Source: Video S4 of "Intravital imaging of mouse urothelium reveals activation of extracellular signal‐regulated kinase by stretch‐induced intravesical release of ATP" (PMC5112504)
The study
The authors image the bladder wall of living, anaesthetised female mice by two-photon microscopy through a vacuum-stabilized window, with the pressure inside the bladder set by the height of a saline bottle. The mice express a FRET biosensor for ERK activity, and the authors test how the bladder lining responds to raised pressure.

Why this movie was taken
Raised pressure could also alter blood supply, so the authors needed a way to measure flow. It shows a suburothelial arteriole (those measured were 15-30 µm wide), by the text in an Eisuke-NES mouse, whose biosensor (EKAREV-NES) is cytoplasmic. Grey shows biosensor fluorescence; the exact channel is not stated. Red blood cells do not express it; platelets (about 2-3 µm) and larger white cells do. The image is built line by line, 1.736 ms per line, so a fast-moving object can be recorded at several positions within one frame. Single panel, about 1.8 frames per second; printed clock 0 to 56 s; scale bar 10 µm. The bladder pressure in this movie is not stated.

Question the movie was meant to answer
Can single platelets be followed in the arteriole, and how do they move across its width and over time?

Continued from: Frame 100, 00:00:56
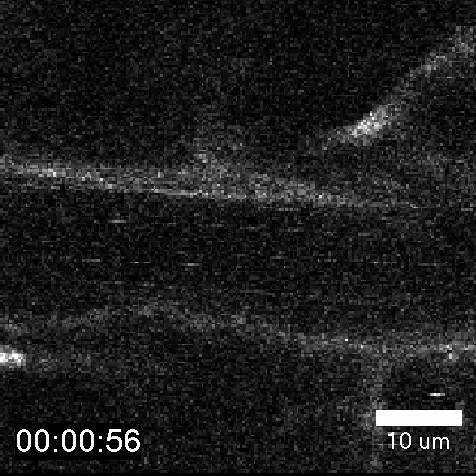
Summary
This suburothelial arteriole supplied a continuously sheared bloodstream beneath the bladder lining. Its wall, the stroma and passing platelets carry the cytoplasmic biosensor; red cells and plasma stay dark. From 0 to 56 s platelets kept one direction. Their marks advance by equal steps from one image row to the next, so each step is very probably one scan line. Across about 180 traced rows, median speed rose from 2.1 mm/s within 1 µm of the wall to 2.5 at 1-2 µm, 3.1 at 2-3 µm and 3.5 mm/s beyond 5 µm. The slowest, against the endothelium, moved at 1.3-1.5 mm/s (3, 27, 45, 51 s), the fastest near the axis above 4 mm/s (16, 22, 51 s). Drag at the wall probably sets this gradient; mouse ear vessels likewise show 1.5-3 times faster flow centrally (PMC4059650). No platelet visibly stuck, and scans with few platelets were followed by brisk flow.

The lumen was usually 15-18 µm wide between the inner edges of its walls. Narrowings at 5 and 9 s lasted one scan, and that at 36 s two. The one beginning at 45 s was uneven, deepest at 47 s, and took about 4 s to clear. Neighbouring tissue shifted each time, so displacement explains them better than constriction; that at 56 s recovered only partly before the end. Perivascular cells brightened and faded as tissue moved through focus, which says nothing reliable about ERK activity.

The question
Partly. Single platelets can be followed along the vessel within one scan, clearly at 0, 37 and 47 s, but not between scans: at 2 mm/s one travels about 1 mm, far beyond the field. Speed rises away from the wall (3, 26, 54 s), with exceptions (mid-lumen, about 1.7-2 mm/s at 47 s) that out-of-plane depth could explain. Crossing the lumen takes about 115 ms of scanning, so heartbeat also mixes with position. The rows' slant follows the scan, so sideways drift is not shown. Over 56 s speed shows no sustained change: each quarter of the movie gives medians of 2.4-2.7 mm/s near the walls and 3.1-3.6 mm/s deeper. Margination is only suggested, because slow platelets leave more marks.

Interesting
1. Flow only 2-3 µm from a wall was already near axial speed (median 3.1 against 3.5 mm/s; single rows about 4 mm/s at 51 s). A parabola with that peak would give roughly half as much there, so the profile looks blunted, perhaps by a red-cell core. Confidence is moderate, since central rows may lie out of plane and similar depths also gave slower rows. Repeated line scans at known depths, timed to the ECG, with labelled plasma and red cells, would test it.

2. Some cells left marks 4-7 µm long, more than a platelet's 2-3 µm, and passed without stopping: near a wall (13, 16, 35, 37 s) and in mid-lumen (9, 21 s). They could be white cells or platelet clumps, and they show no clear preference for the wall. Confidence is fair that they are larger than platelets, low in their identity. Antibodies to CD41 and CD45, with faster scanning, would separate them.

3. The far wall and nearby stroma shifted together several times (5, 9, 36, 45-47 s, probably 56 s). Bladder muscle activity, breathing or window motion could cause this. I am fairly confident of the movement, not its cause. Simultaneous bladder pressure and breathing records, with fast depth stacks, would identify it and show whether these shifts alter flow.

